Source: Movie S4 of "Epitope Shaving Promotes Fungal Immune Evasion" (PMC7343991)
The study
The authors ask how the fungal pathogen C. albicans changes the β-1,3-glucan exposed on its cell surface in response to host signals such as lactate, and whether the secreted exoglucanase Xog1 matters for this and for recognition by immune cells.

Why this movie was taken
It is one of a set comparing wild-type and xog1Δ (XOG1 deleted) yeast grown in glucose with or without lactate. Here xog1Δ cells grown in glucose plus lactate, then inactivated with thimerosal (so not living), were mixed with mouse bone marrow-derived macrophages at 3 yeast per macrophage. Single greyscale panel with no visible fluorescent marker, apparently transmitted light; spinning-disk microscope. The methods give one image every 2 min for 2 h, but the file has 45 frames, so the exact frame timing is unsure. No printed clock or scale bar. The frames carry no labels; the identification rests on the file number and caption.

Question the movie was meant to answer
How do macrophages interact with these yeast cells, and are any yeast engulfed during the recording?

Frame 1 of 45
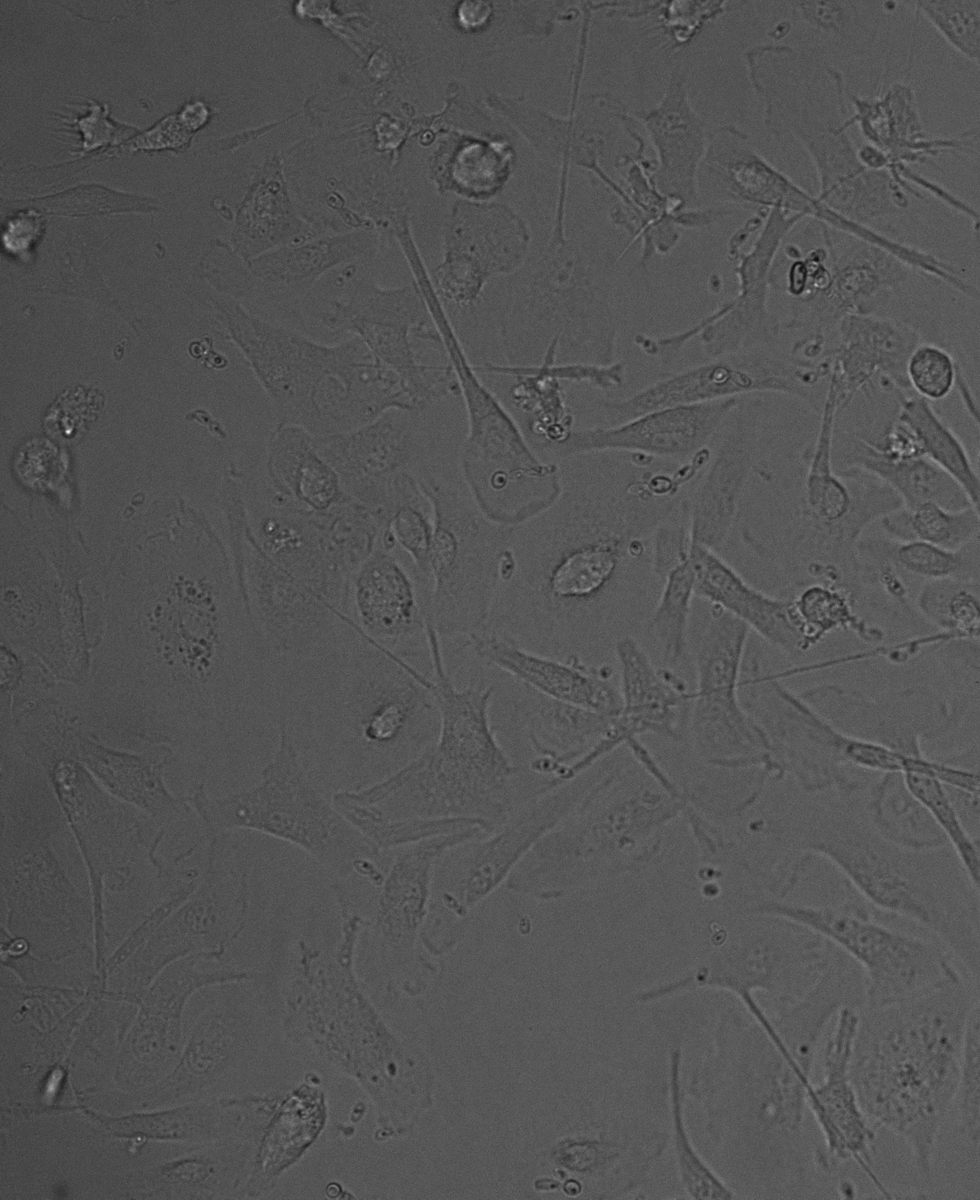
Bone marrow-derived macrophages share this dish with killed Candida albicans yeast, and because the yeast cannot grow or move themselves, any lasting capture must be the macrophages' work, though loose cells can also drift. Macrophages normally find such prey by probing with lamellipodia and thin processes. Dectin-1, their main receptor for β-1,3-glucan, clusters on contact and signals through Syk to build an actin-driven cup that closes into a phagosome. Lactate is known to make wild-type C. albicans mask this glucan. Xog1 is thought to help by trimming exposed glucan, so xog1Δ cells probably stay more visible despite lactate. The movie tests how macrophages handle them, but has no wild-type comparison of its own.

At the start, the macrophages are adherent and mixed in form: many are broad and thin, others spindle-shaped with long tails, and a few are rounded or ruffled. The yeast are small ovals, singly, in pairs or in short chains of cells that probably had not separated before killing. Some lie free in gaps between macrophages, while others coincide with macrophage bodies, including one in the broad end of a long-tailed cell. Transmitted light cannot show whether these are engulfed or merely lying on top, so uptake may already have begun.

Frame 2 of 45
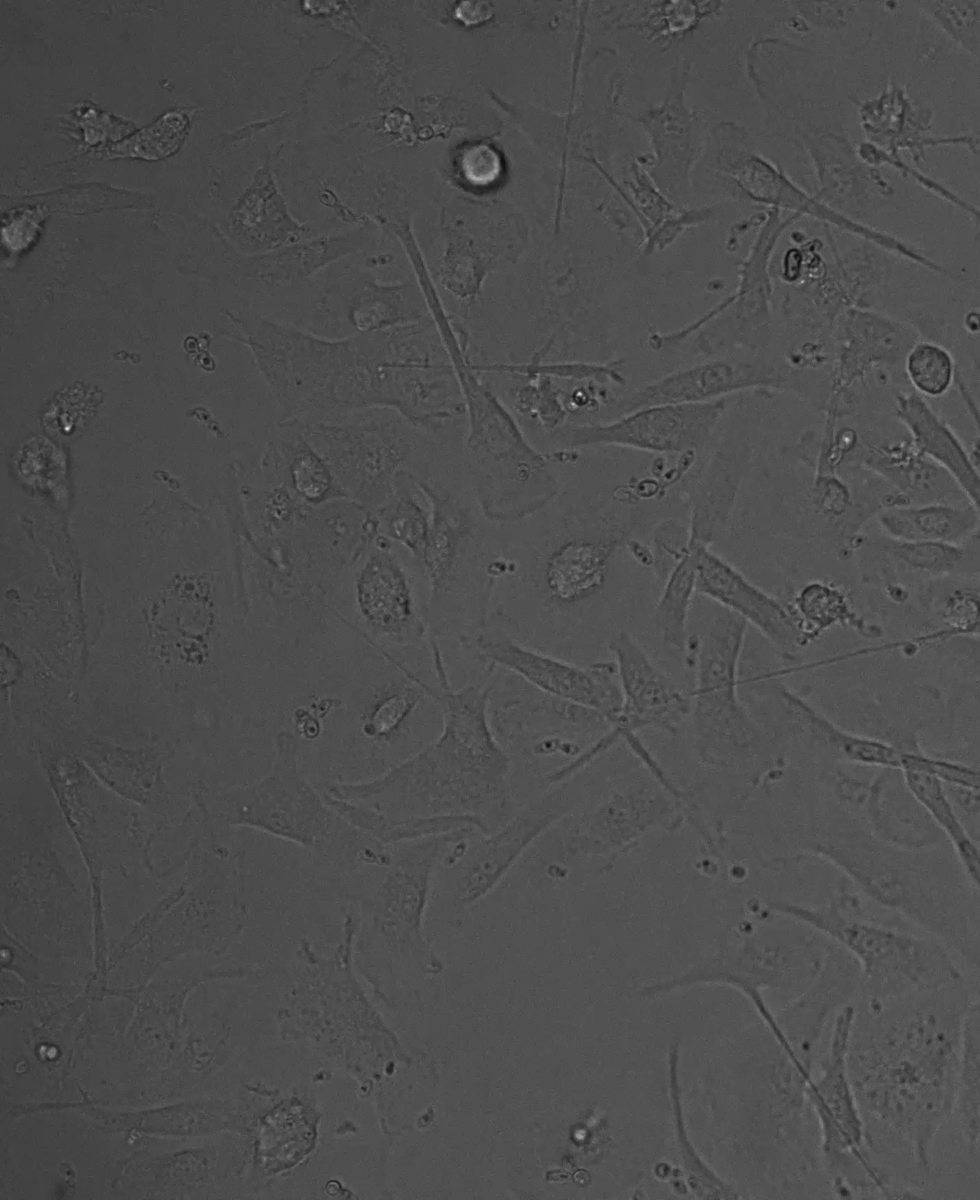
The macrophages are actively remodelling their edges while the yeast supply around them shifts, so contacts are forming but no clear engulfment is visible yet. In the long-tailed macrophage, the round body in the broad end is one end of a short chain of yeast, and the whole chain has slid sideways by about one yeast length toward the cell's margin, so that its other end now lies outside. The cell's outer edge has hardly moved. A chain that crosses the margin cannot be in a closed phagosome, so these yeast probably ride on the surface, either drifting or carried by the cortex.

The ruffled macrophage near it has changed outline, and the yeast along its lower side now lie to one side, probably pulled along or rearranged by its ruffles. A slender process farther up still ends at a yeast-sized body, so that contact has lasted. Nearby, a branched macrophage has withdrawn a thin spike, and a neighbour has rounded up.

Several yeast have appeared where none lay before, including a cluster in a gap and a pair beside a narrow tail. Killed cells must have drifted or settled there, so arrival alone is not capture.

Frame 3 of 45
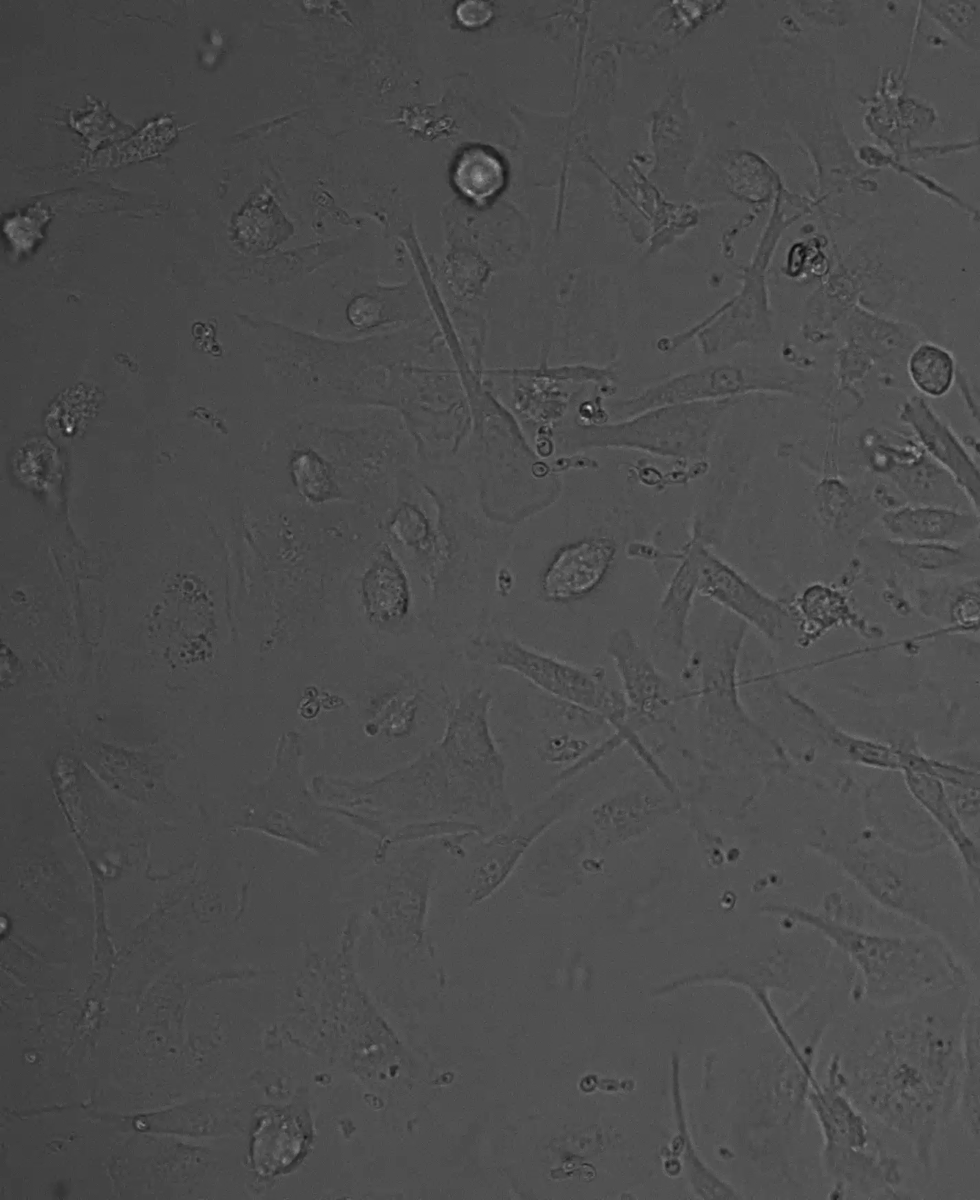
The macrophages are still rearranging quickly, but the yeast are only touching them so far; no closed uptake is visible. In the long-tailed macrophage, the yeast chain keeps sliding outward: its round end body now sits on the cell's margin, the rest of the chain lies beyond it, and a newly arrived yeast pair settles alongside. This supports yeast riding on the surface and argues against a phagosome.

Not every contact lasts: the pair beside a narrow tail is no longer there, so those yeast probably drifted off or left focus. By contrast, the slender process still holds a yeast at its tip, suggesting real adhesion, while its macrophage shows a clearer fan-shaped sheet behind it. Nearby, another macrophage has lost its long tail and rounded up, probably by actomyosin contraction after adhesion release. A spindle cell's tip now abuts a bright yeast cluster.

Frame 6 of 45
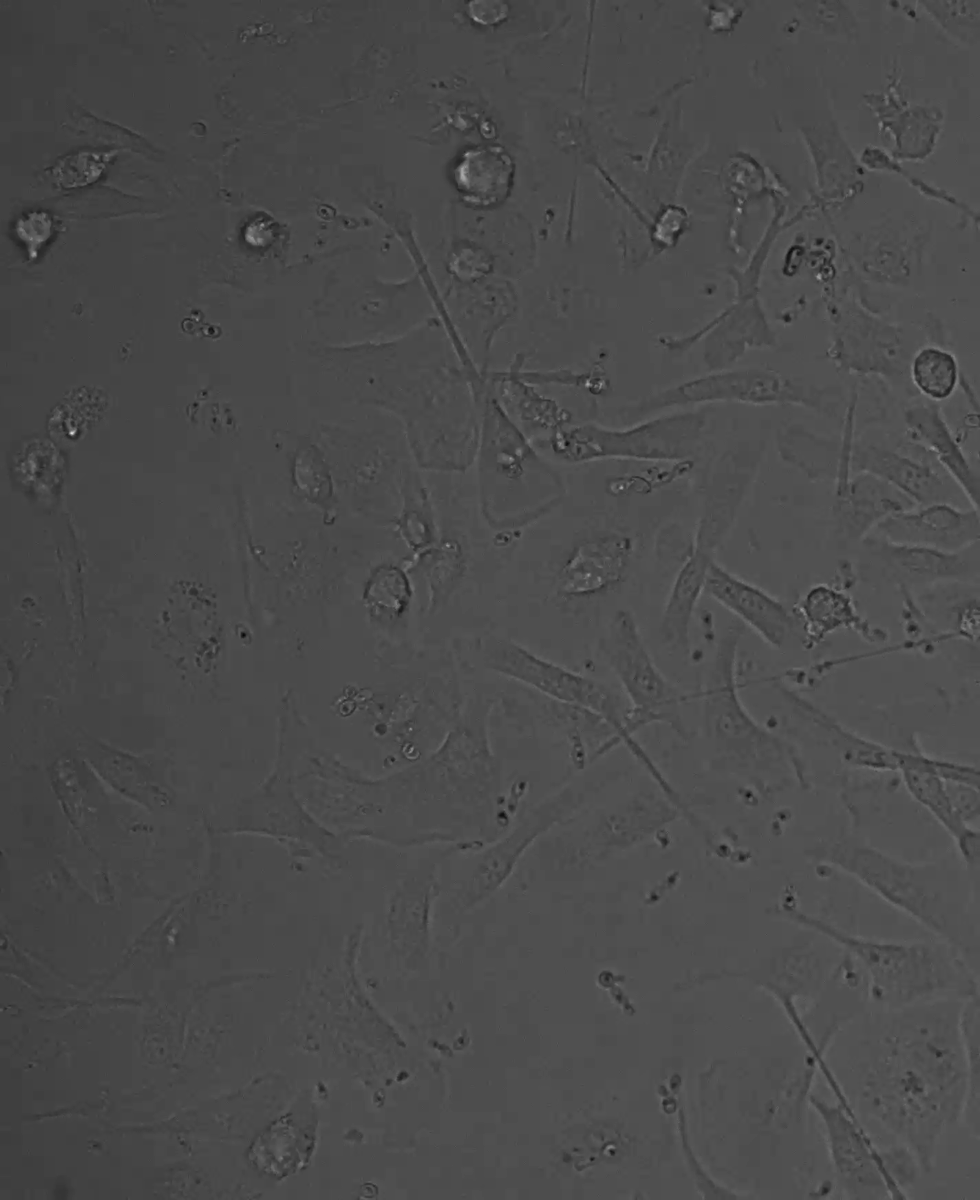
The spindle macrophage is now taking yeast into its tip, the strongest sign of uptake so far. Its tip meets a large oval yeast and a neighbouring chain around frame 4, and by this frame it has thickened into a blunt end with those bodies within its outline. This fits a phagocytic cup folding around them, probably through glucan binding to Dectin-1, though overlap in depth could look similar. The two or so frames it took, probably 4 to 6 min, suit other work in which a macrophage line took 4.2 min on average to engulf killed C. albicans yeast (PMC3305454).

In the long-tailed macrophage, the yeast on the margin reverses and moves inward by about one and a half yeast lengths with a neighbour, while the outer beads of its chain part from it and stay by the spindle cell's tip. Because the chain had been partly outside, rearward actin flow pulling on surface-bound yeast explains this better than transport of a phagosome. The nearby bright cluster has changed, and a yeast now sits at the end of a thin process that crosses the long-tailed cell's tail, so macrophages may be sharing the prey.

The slender process still holds its yeast without obvious engulfment. A ruffled macrophage has contracted to a compact body on a long tail, while a free chain in an open gap turns and drifts uncaptured.

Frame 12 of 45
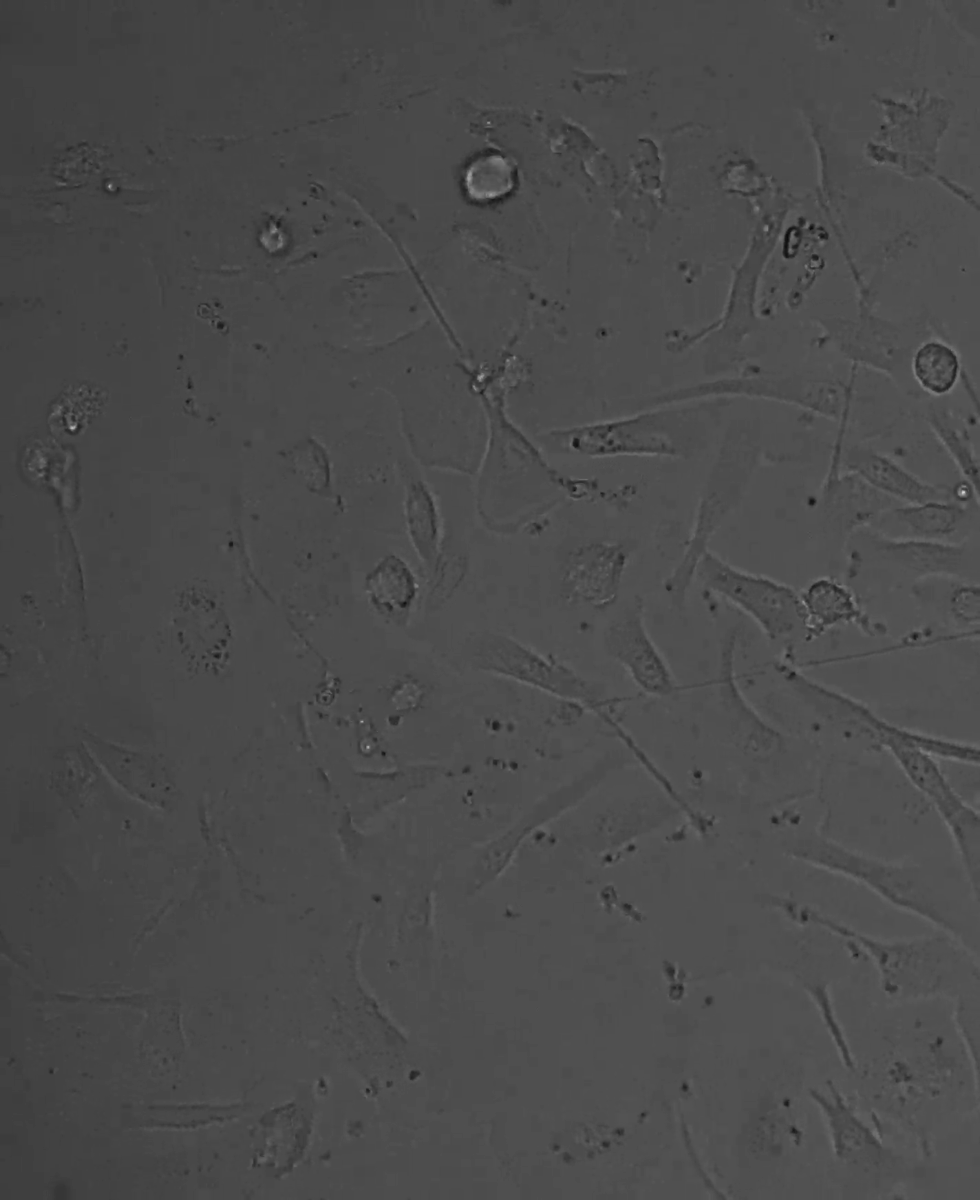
The spindle macrophage takes more yeast, this time off its neighbour. The bright yeast that lay over the long-tailed macrophage's broad end become linked to the spindle cell's tip, are drawn back across the neighbour's margin, and end as a round body at the tip and then just inside it. The long-tailed cell therefore never sealed them in a phagosome; the spindle cell probably gripped them harder and pulled with its own actin and myosin. Its tip then contracts and narrows with this body leading and several smaller dark bodies behind. Cargo kept through such a shape change fits phagosomes, although yeast stuck on top remain possible.

The thin process that crosses the long-tailed cell's tail shortens steadily and reels in the yeast at its end, over a distance of several yeast lengths. The yeast pass the granular cell and finish against that tail. Free drift would not track a shrinking process, so retrograde flow and myosin probably did this.

The long-tailed macrophage now sends a new arm from its broad end onto the short chain beside it, which had long lain uncaptured. No closed cup is visible there. The slender process on the branched cell keeps its yeast, but the fan-shaped sheet behind it has narrowed, so adhesion alone has not led to visible uptake.

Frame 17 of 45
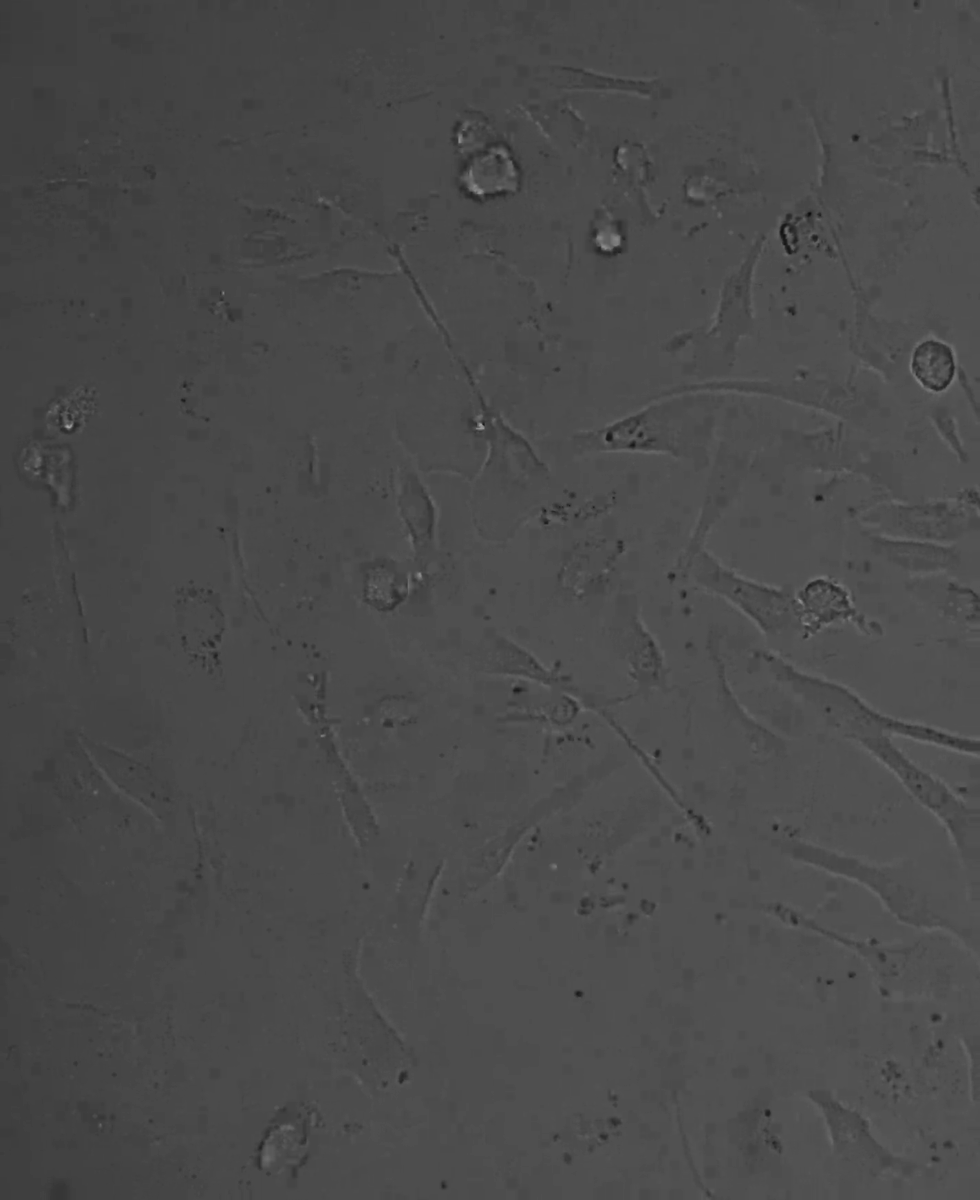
The macrophages are holding on to some yeast while losing others, and the case for internal cargo strengthens. In the spindle macrophage, the tip pulls back by about two yeast lengths and becomes wedge-shaped, and about five round bodies, led by the largest, travel with it. Yeast merely lying on top would be less likely to keep pace, so phagosomes are the best reading, though bound surface yeast could also be dragged. The yeast reeled in earlier stay clustered on the long-tailed macrophage's narrow tail, held but not visibly engulfed.

The long-tailed macrophage's new arm did not secure its target: it withdraws early, leaving the chain outside. The chain, still recognisable by its large oval yeast, then drifts against the cell's leading edge beside a yeast pair already there, and together they make a granular strip.

A ruffled cell beside this macrophage's tail rounds up; a small rounded cell, probably the same one, then moves away by several yeast lengths in a single frame. That is too fast for crawling, so it has probably detached and is drifting. Elsewhere, a macrophage with fine arms enters a gap where several yeast had lain. Most are no longer there, but drift could explain their loss as well as capture.

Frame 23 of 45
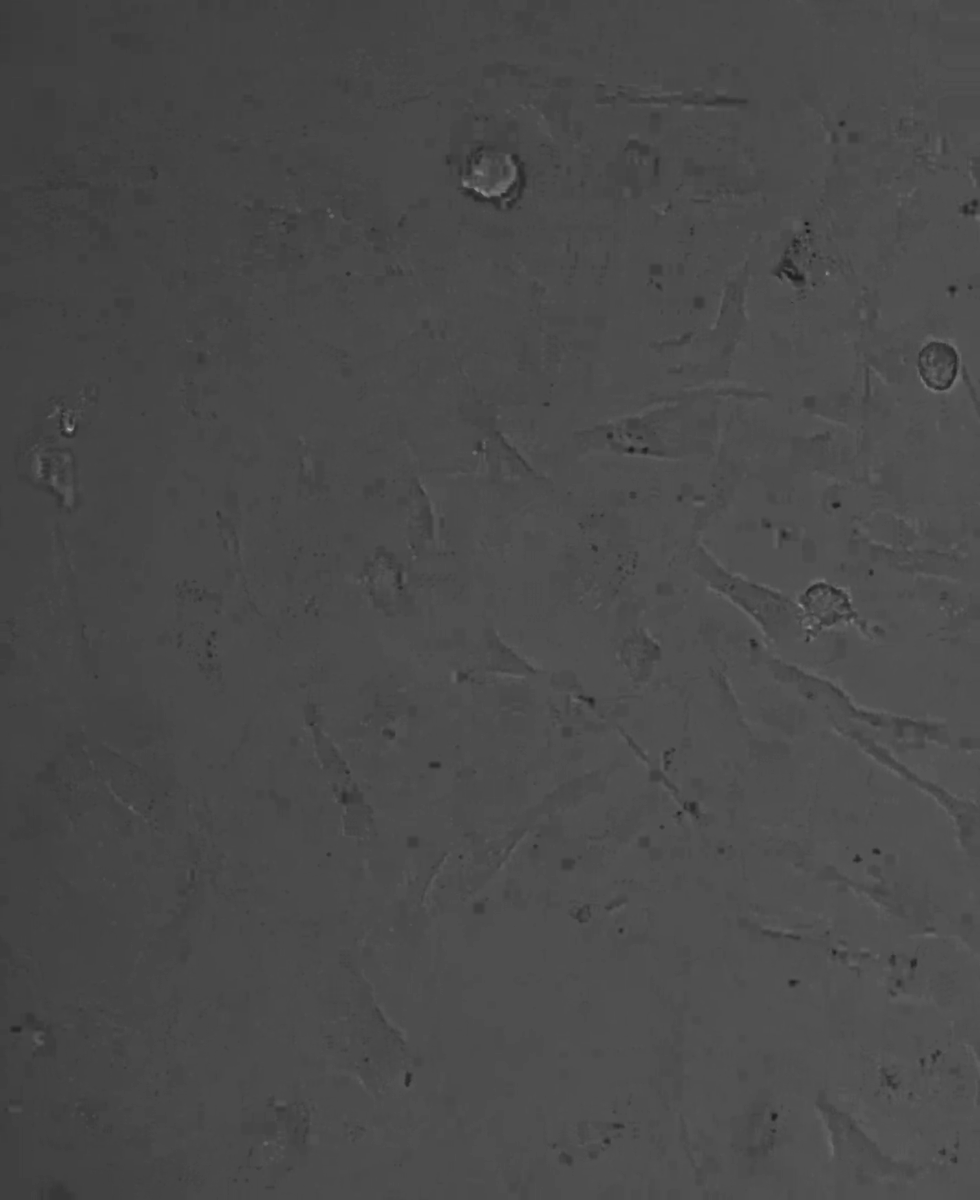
The spindle macrophage keeps its cargo through this interval with little rearrangement. The bodies hold almost the same positions relative to one another: the largest in front, smaller ones behind, and the two along the lower edge that were already there. Some look smaller and fainter, but fine detail is fading across the whole picture as the video file loses quality, so this does not show cargo being digested or moved. A fixed arrangement of bodies fits a group of phagosomes at rest, though yeast stuck to the surface could look alike.

For the same reason, little can be concluded from other apparent losses. The granular strip beside the long-tailed macrophage is reduced to scattered specks and that cell's tail vanishes, but no transfer of yeast and no retraction is visible.

Near the top, the small bright rounded cell meets a neighbour and then fades; fusion or engulfment is not shown. Dark bodies remain at the slender process's tip, still without visible uptake.

